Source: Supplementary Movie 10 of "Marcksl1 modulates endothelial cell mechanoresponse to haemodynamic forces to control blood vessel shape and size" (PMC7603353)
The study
The authors change the level of the actin-binding protein Marcksl1 in endothelial cells of living zebrafish embryos and film cell shape, membrane and actin as vessels form and carry blood.

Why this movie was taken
To follow the same embryo, with extra Marcksl1b in some endothelial cells (mosaic expression), under different blood flow. Flow is changed with the anaesthetic tricaine: the normal imaging dose (1X, 160 µg/ml), then 4X (640 µg/ml) to reduce heart contraction, then washout back to 1X. There is no separate control embryo. Colours are not stated for this movie; by analogy with related movies, magenta is probably Marcksl1b-EGFP at the membrane and green Lifeact (actin). Exact age is not stated in the text available (probably about 2 days). Frames show one field of trunk vessels; scale bar 10 µm. The clock, probably hours:minutes, reads 00:00 in the first frame and 02:58 in the last; it may restart between treatments, so check it and any dose labels.

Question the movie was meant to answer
Do the endothelial membrane and vessel width change when blood flow is changed, and if so how?

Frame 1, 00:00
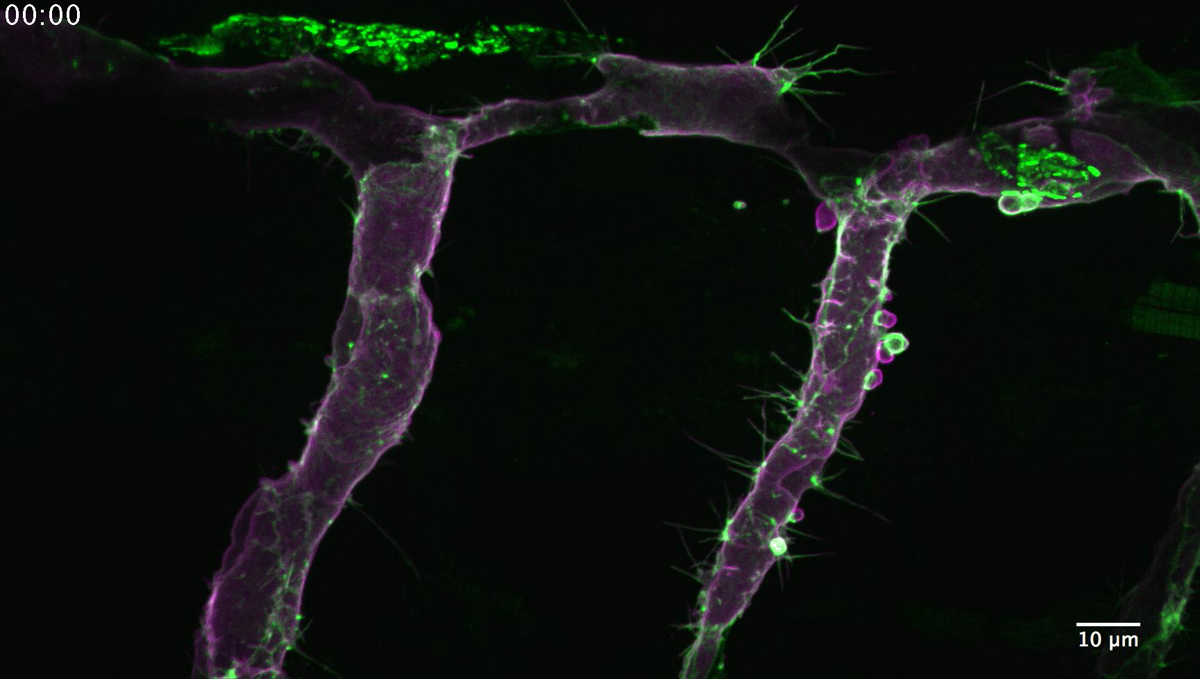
Two intersegmental vessels climb between the somites and join the dorsal longitudinal vessel above them. Each is a tube of thin endothelial cells whose actin cortex, just under the membrane, must resist the outward push of blood pressure. Marcksl1b binds both membrane and actin, so an excess may change how well the cortex holds. Raising tricaine to weaken the heartbeat, then washing it out, will test whether flow and pressure drive membrane shape and vessel width in the same cells.

At the start, presumably under 1X tricaine although no dose is shown, both vessels look open, with membrane outlining a broad interior; flow itself is not visible. The left one is wider, roughly 14 µm against 10 µm, and fairly smooth. The right one bears many actin-rich filopodia and a cluster of round blebs on its outer, tissue-facing surface. Some blebs show mainly the presumed Marcksl1b membrane signal, while others have a strong Lifeact rim. In other blebbing cells, membrane swells out before cortex reassembles and pulls it back, so these are probably different stages of that cycle. Pressure could be pushing them out, but cell contractility could too. The granular bright patches near the dorsal vessel are probably autofluorescent pigment cells.

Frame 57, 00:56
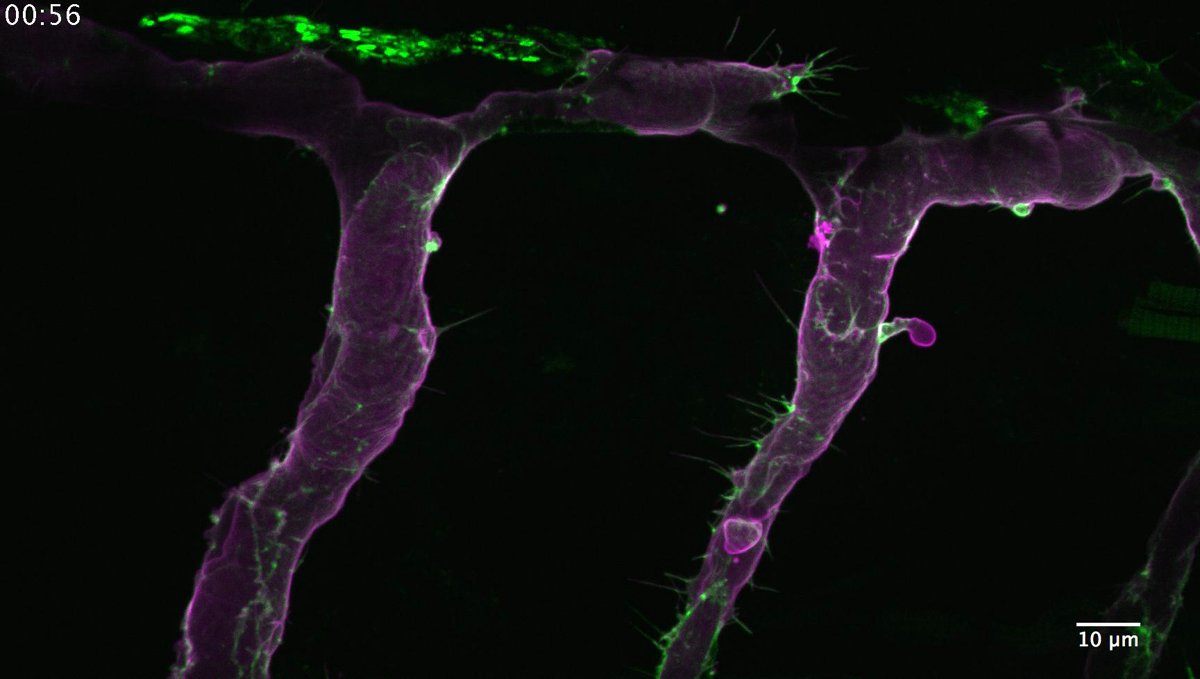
The upper part of the right intersegmental vessel is dilating, from about 10 to 13 µm, and much of that gain is already present by about 00:19. Its lower part does not widen, but the left vessel does: it gains about 2 µm along most of its length, steadily and mostly after 00:20. So the dilation is not confined to one vessel, though its speed differs from place to place. Sustained pressure may be stretching a wall whose cortex excess Marcksl1b has made more yielding, although cell spreading or normal maturation could also widen it. No dose is shown, so this is best read as a baseline.

Blebbing persists, but with fewer, larger blebs by the end. One now has a Lifeact-rich neck and a tip showing mainly membrane signal, as if cortex has reassembled at the base but not around the tip. Filopodia have thinned out along the widened stretch.

My earlier staging was too simple: an actin-poor bleb stays near the junction until about 00:47 and is crumpled at 00:56. Blebs elsewhere usually retract within minutes, so cortical repair there is probably failing.

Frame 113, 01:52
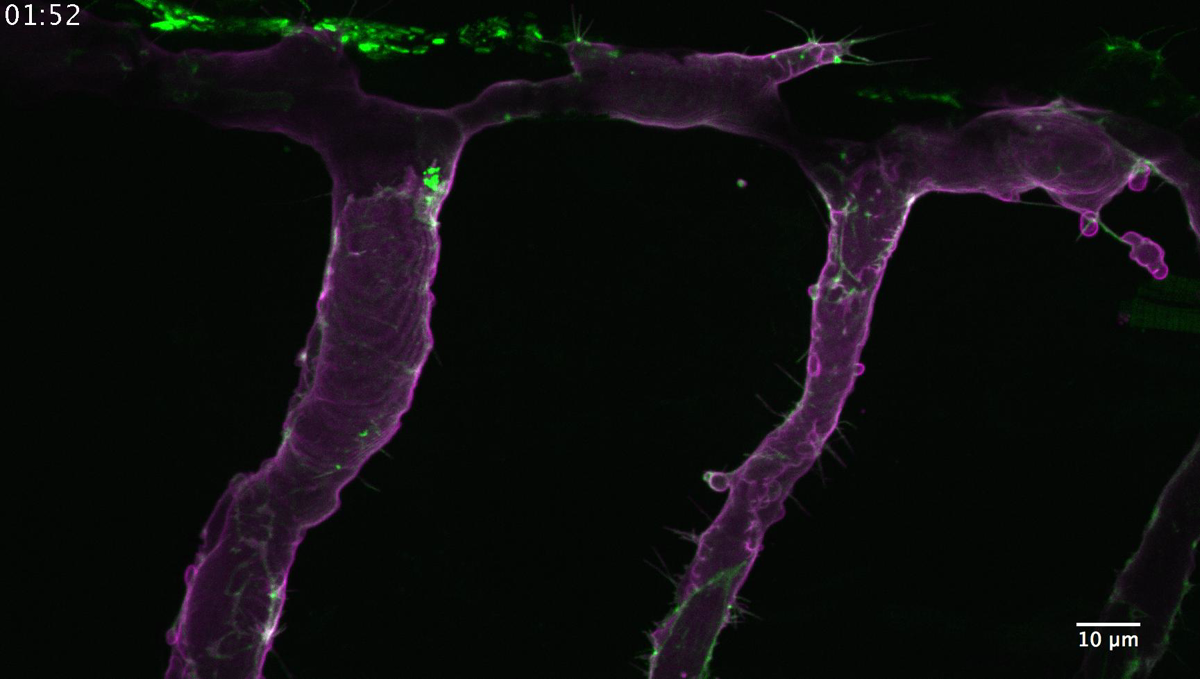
The upper right intersegmental vessel loses its dilation, narrowing from about 13 to 8-9 µm; most of the loss falls between about 01:10 and 01:35 and the rest follows more slowly. This reversal makes the earlier widening unlikely to have been stable maturation. The clock runs on with no new dose marked, so a change of drug is not needed to explain it. Meanwhile the left vessel keeps widening, from about 15-16 to 17-18 µm. A uniform change in pressure alone does not explain opposite responses; local flow redistribution or cell contraction and rearrangement could.

The vessels still bleb. The stalked bleb on the right vessel becomes a mix of Lifeact-rich and actin-poor lobes at 01:05 and is gone by 01:15, while blebs on the dorsal vessel and lower right vessel gain Lifeact rims, consistent with cortical repair. The crumpled bleb near the junction instead breaks into fragments.

One site on the dorsal vessel blebs again and again. A Lifeact-rimmed bleb there is drawn back to a stub at 01:41, yet a large, two-lobed, actin-poor bleb replaces it by 01:42. It then breaks up into branching lobes, and by 01:52 a cluster of them hangs from a thin Lifeact strand. Cortex there seems able to retract a bleb but not to hold the membrane afterwards.

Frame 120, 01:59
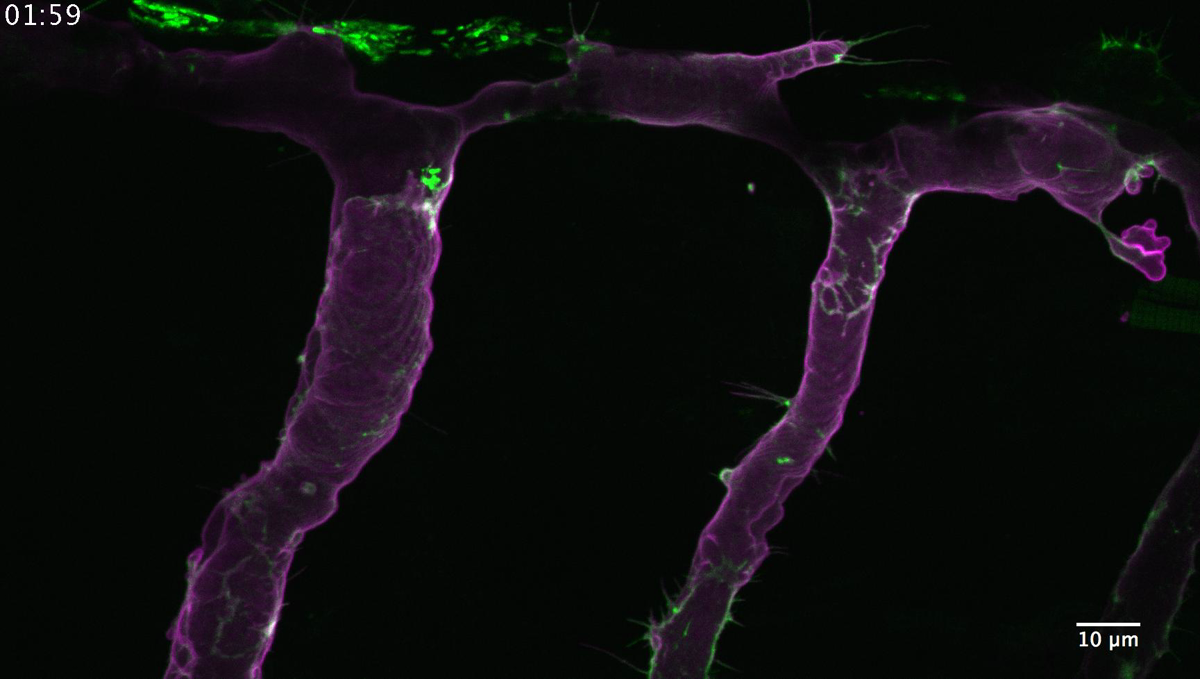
The bleb system on the dorsal vessel is still growing. The tip of the hanging cluster has swollen again by 01:53. By 01:56 a chain of blebs reaches out from the vessel, Lifeact-rimmed near the base and actin-poor further out. This fits cortex rebuilding on older lobes while membrane bursts out beyond it. The newest lobe meets the cluster by 01:57, and the bright line between them is probably two membranes pressed together. The base then draws into a Lifeact-lined, tapered stalk while the tip turns lobed.

Elsewhere cortical repair succeeds: a bleb low on the right vessel alternates between Lifeact-rich and actin-poor rims within minutes, then shrinks to a small Lifeact-rich knob, while smaller blebs higher up disappear. Lifeact loops sharpen in the upper right vessel, probably at an endothelial cell border. Widths of both vessels hold nearly steady, so blebbing can continue without dilation. Either blood pressure or contractility could drive it.

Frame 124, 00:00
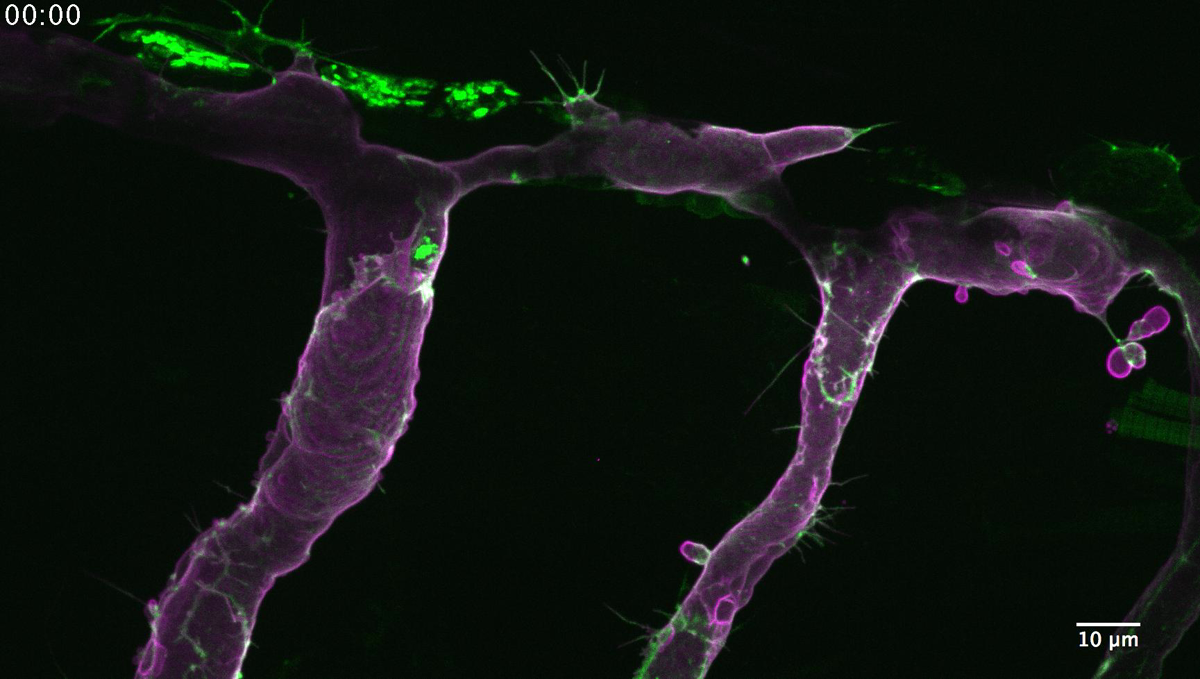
The embryo is now in 4X tricaine: a card before this run gives that dose and '15 minutes later', and the clock restarts. The heartbeat should therefore be weakening, although neither heart nor flow is visible; tricaine is known to lower heart rate and so trunk blood flow (PMC6294260). Because the card comes after it, the right vessel's narrowing in the first run cannot be blamed on the higher dose.

Across the gap, the right intersegmental vessel has narrowed further only along its middle stretch, from about 8 to 6-7 µm; its upper part is unchanged. A weaker heartbeat could let that wall recoil, but narrowing had already begun in the first run. The left vessel stays about as wide as before, so there is no uniform pressure response. More filopodia show on the right vessel, though this run is recorded more brightly.

Blebbing continues. Small, actin-poor blebs now dot the dorsal vessel, and a bleb low on the right vessel has a membrane-rich tip on a Lifeact-rich base. The stalked cluster has become rounded lobes on a thin Lifeact strand, one lobe with a partly rebuilt cortex. If flow is already low, residual pressure or contractility must still push membrane out.

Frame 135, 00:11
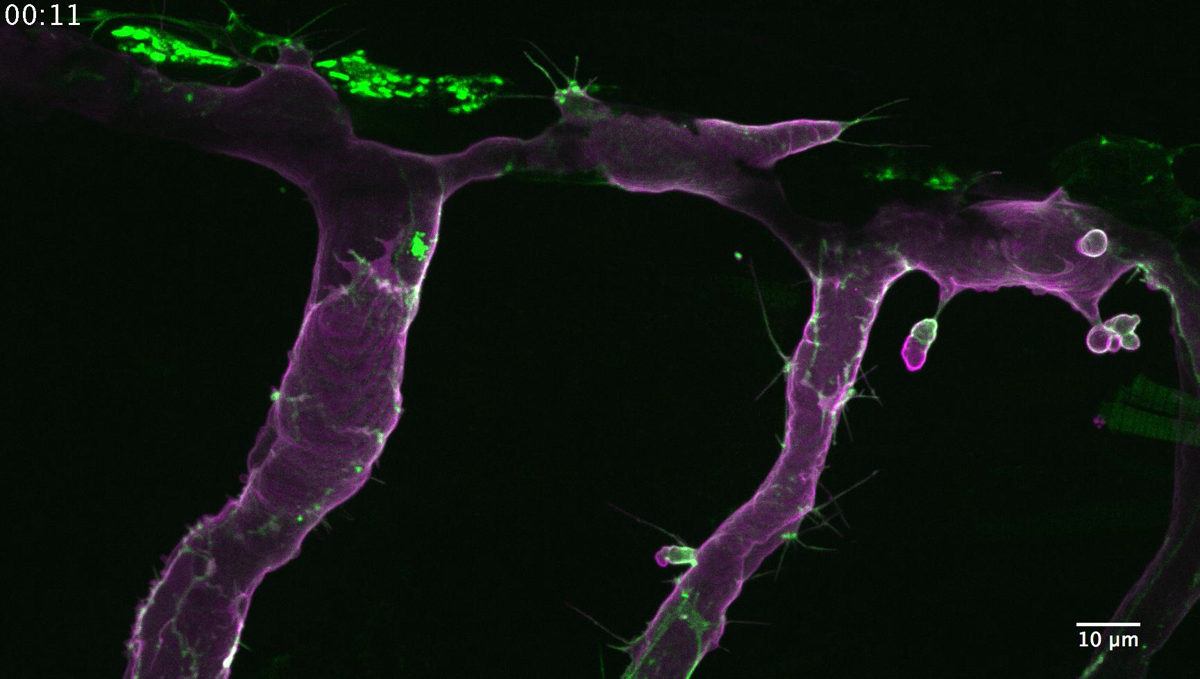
Endothelial cells on the dorsal vessel repeat the serial blebbing seen earlier, this time from a new site and under 4X tricaine. The small actin-poor bleb near the junction has become a two-lobed protrusion by 00:02, already Lifeact-rimmed at its base. Actin-poor lobes then recur at its tip while Lifeact lines the older part, and by 00:11 it hangs on a tapered stalk. Cortex probably rebuilds from the base outward, leaving the uncoated tip as the weakest place for membrane to yield.

The older stalked cluster does the opposite: most lobes gain Lifeact rims and draw together, consistent with cortical recovery. Repair can be fast. A bleb on the upper right vessel is actin-poor at 00:01, Lifeact-rimmed at 00:02 and gone by 00:03, and a large bleb on the face of the dorsal vessel passes from actin-poor to Lifeact-rimmed between 00:08 and 00:09.

Vessel widths barely change, so there is no clear recoil. The remaining pressure, or cell contractility, still suffices to drive blebs. Filopodia persist, and the Lifeact loop inside the upper right vessel narrows and fades, possibly as a cell border remodels.

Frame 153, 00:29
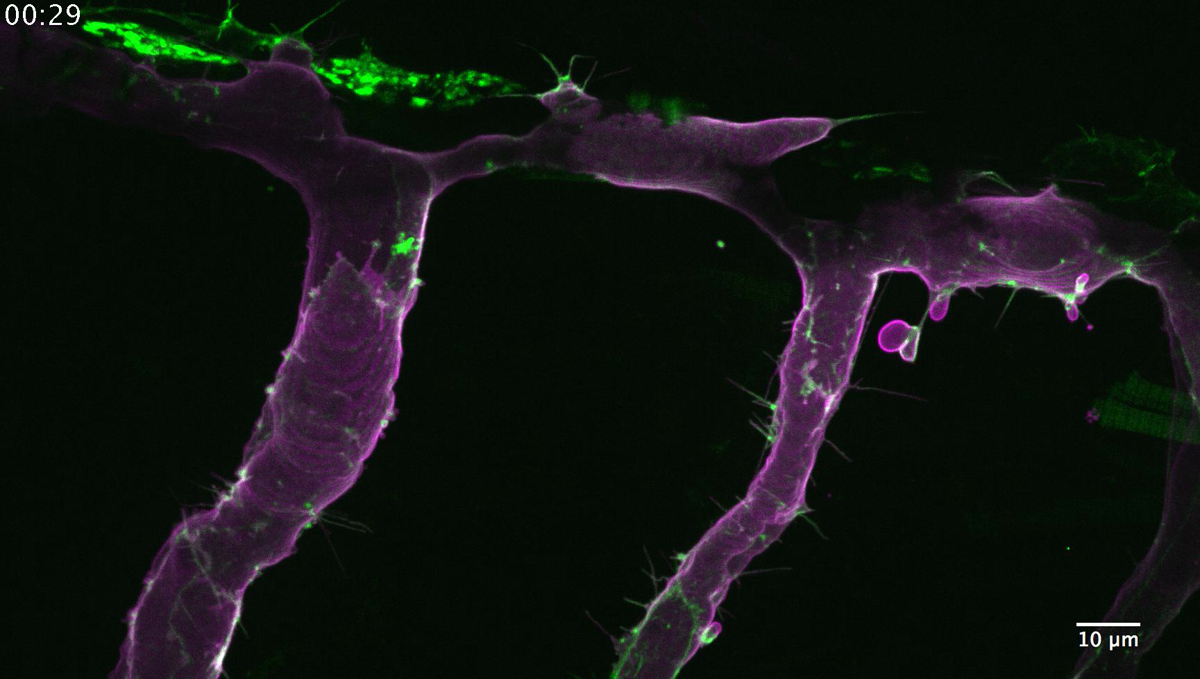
The endothelial cells are now taking back one large bleb system while another keeps bursting. The older stalked cluster on the dorsal vessel puts out fresh actin-poor lobes at 00:14. Most of it then gains Lifeact, collapses into a Lifeact-rich stalk by 00:20 and is drawn up to a few small blebs at the wall by 00:29. Reassembled cortex probably contracts to pull membrane back, and the last speck beside it may have been shed.

The stalked protrusion near the junction keeps swelling. By 00:29 a large, round, actin-poor lobe sits beside a shrunken, Lifeact-lined one, so fluid may have been squeezed between them. New blebs also arise at its base, at 00:14 and 00:29, so the tip is not the only weak place, as I had suggested.

Smaller blebs come and go, filopodia persist and both vessels hold their width. Under 4X tricaine bleb formation has not stopped, about three quarters of an hour after the dose if the card's 15 minutes is counted, so residual pressure or contractility still suffices.

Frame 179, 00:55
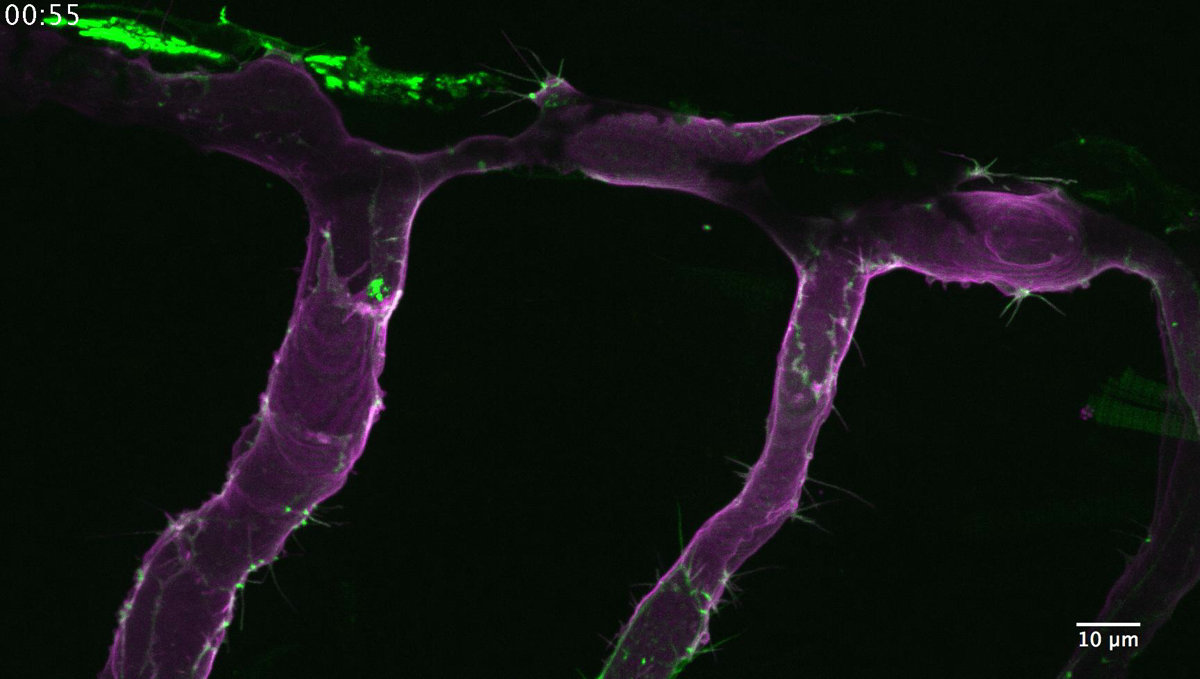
The endothelial cells have now retracted their large blebs and, from about 00:42, replace them only with small bumps. The stalked protrusion is still two-lobed and actin-poor at 00:33, but by 00:38 it has shrunk and gained a strong Lifeact rim. By 00:42 only a short Lifeact-rich stub remains, so rebuilt cortex probably pulled the membrane in. A brief crop of blebs on the upper right vessel at 00:33 is gone by 00:38.

Under 4X tricaine, this quieting suggests that pressure helps drive large blebs, which weakens my view that residual pressure or contractility suffices to keep them forming. It comes nearly an hour after the dose, counting the card's 15 minutes, which could mean the heart slowed gradually; but bleb number has fluctuated before and tricaine could also act on the cells.

The left vessel narrows modestly over the same minutes, by about 1-2 µm, mainly in its upper half (from about 18 to 16-17 µm). This is the first hint of the recoil expected if pressure falls, though the right vessel does not narrow and its middle stretch even gains about 1 µm. Filopodia persist, so actin protrusion continues. In both vessels, internal membrane and Lifeact edges change shape, probably as cell borders remodel.

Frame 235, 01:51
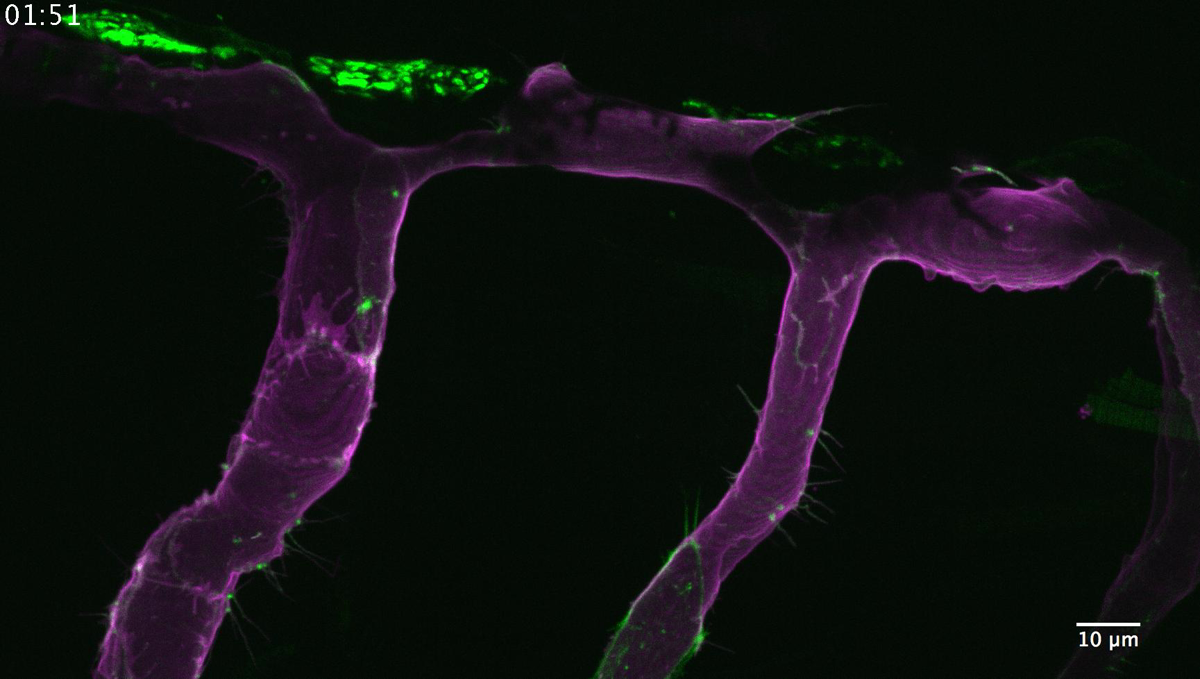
The endothelial cells stay quiet, making no new large blebs for nearly an hour. Only small bumps persist, mainly under the dorsal vessel. Under 4X tricaine, the sustained quiet strengthens the case that flow or pressure feeds large blebs, though the drug or time could also calm the cells.

Width does not follow bleb loss. The right vessel does not narrow, and the upper left vessel regains what it had just lost, from about 16 to 17-18 µm. Its slight recoil was therefore temporary, even though the dose is unchanged.

In that stretch of the left vessel, a membrane-rich cell edge pulls back from the dorsal vessel. Its long spike shortens between about 01:04 and 01:23, then the ragged front becomes a more transverse border with short fingers and Lifeact along it. The cell is probably rearranging against its neighbour, which may help reshape the wall.

Filopodia disappear from parts of the dorsal vessel, and one filopodial tip rounds into a smooth, membrane-rich dome after 01:32. Filopodia survive on the intersegmental vessels, so actin protrusion declines only locally.

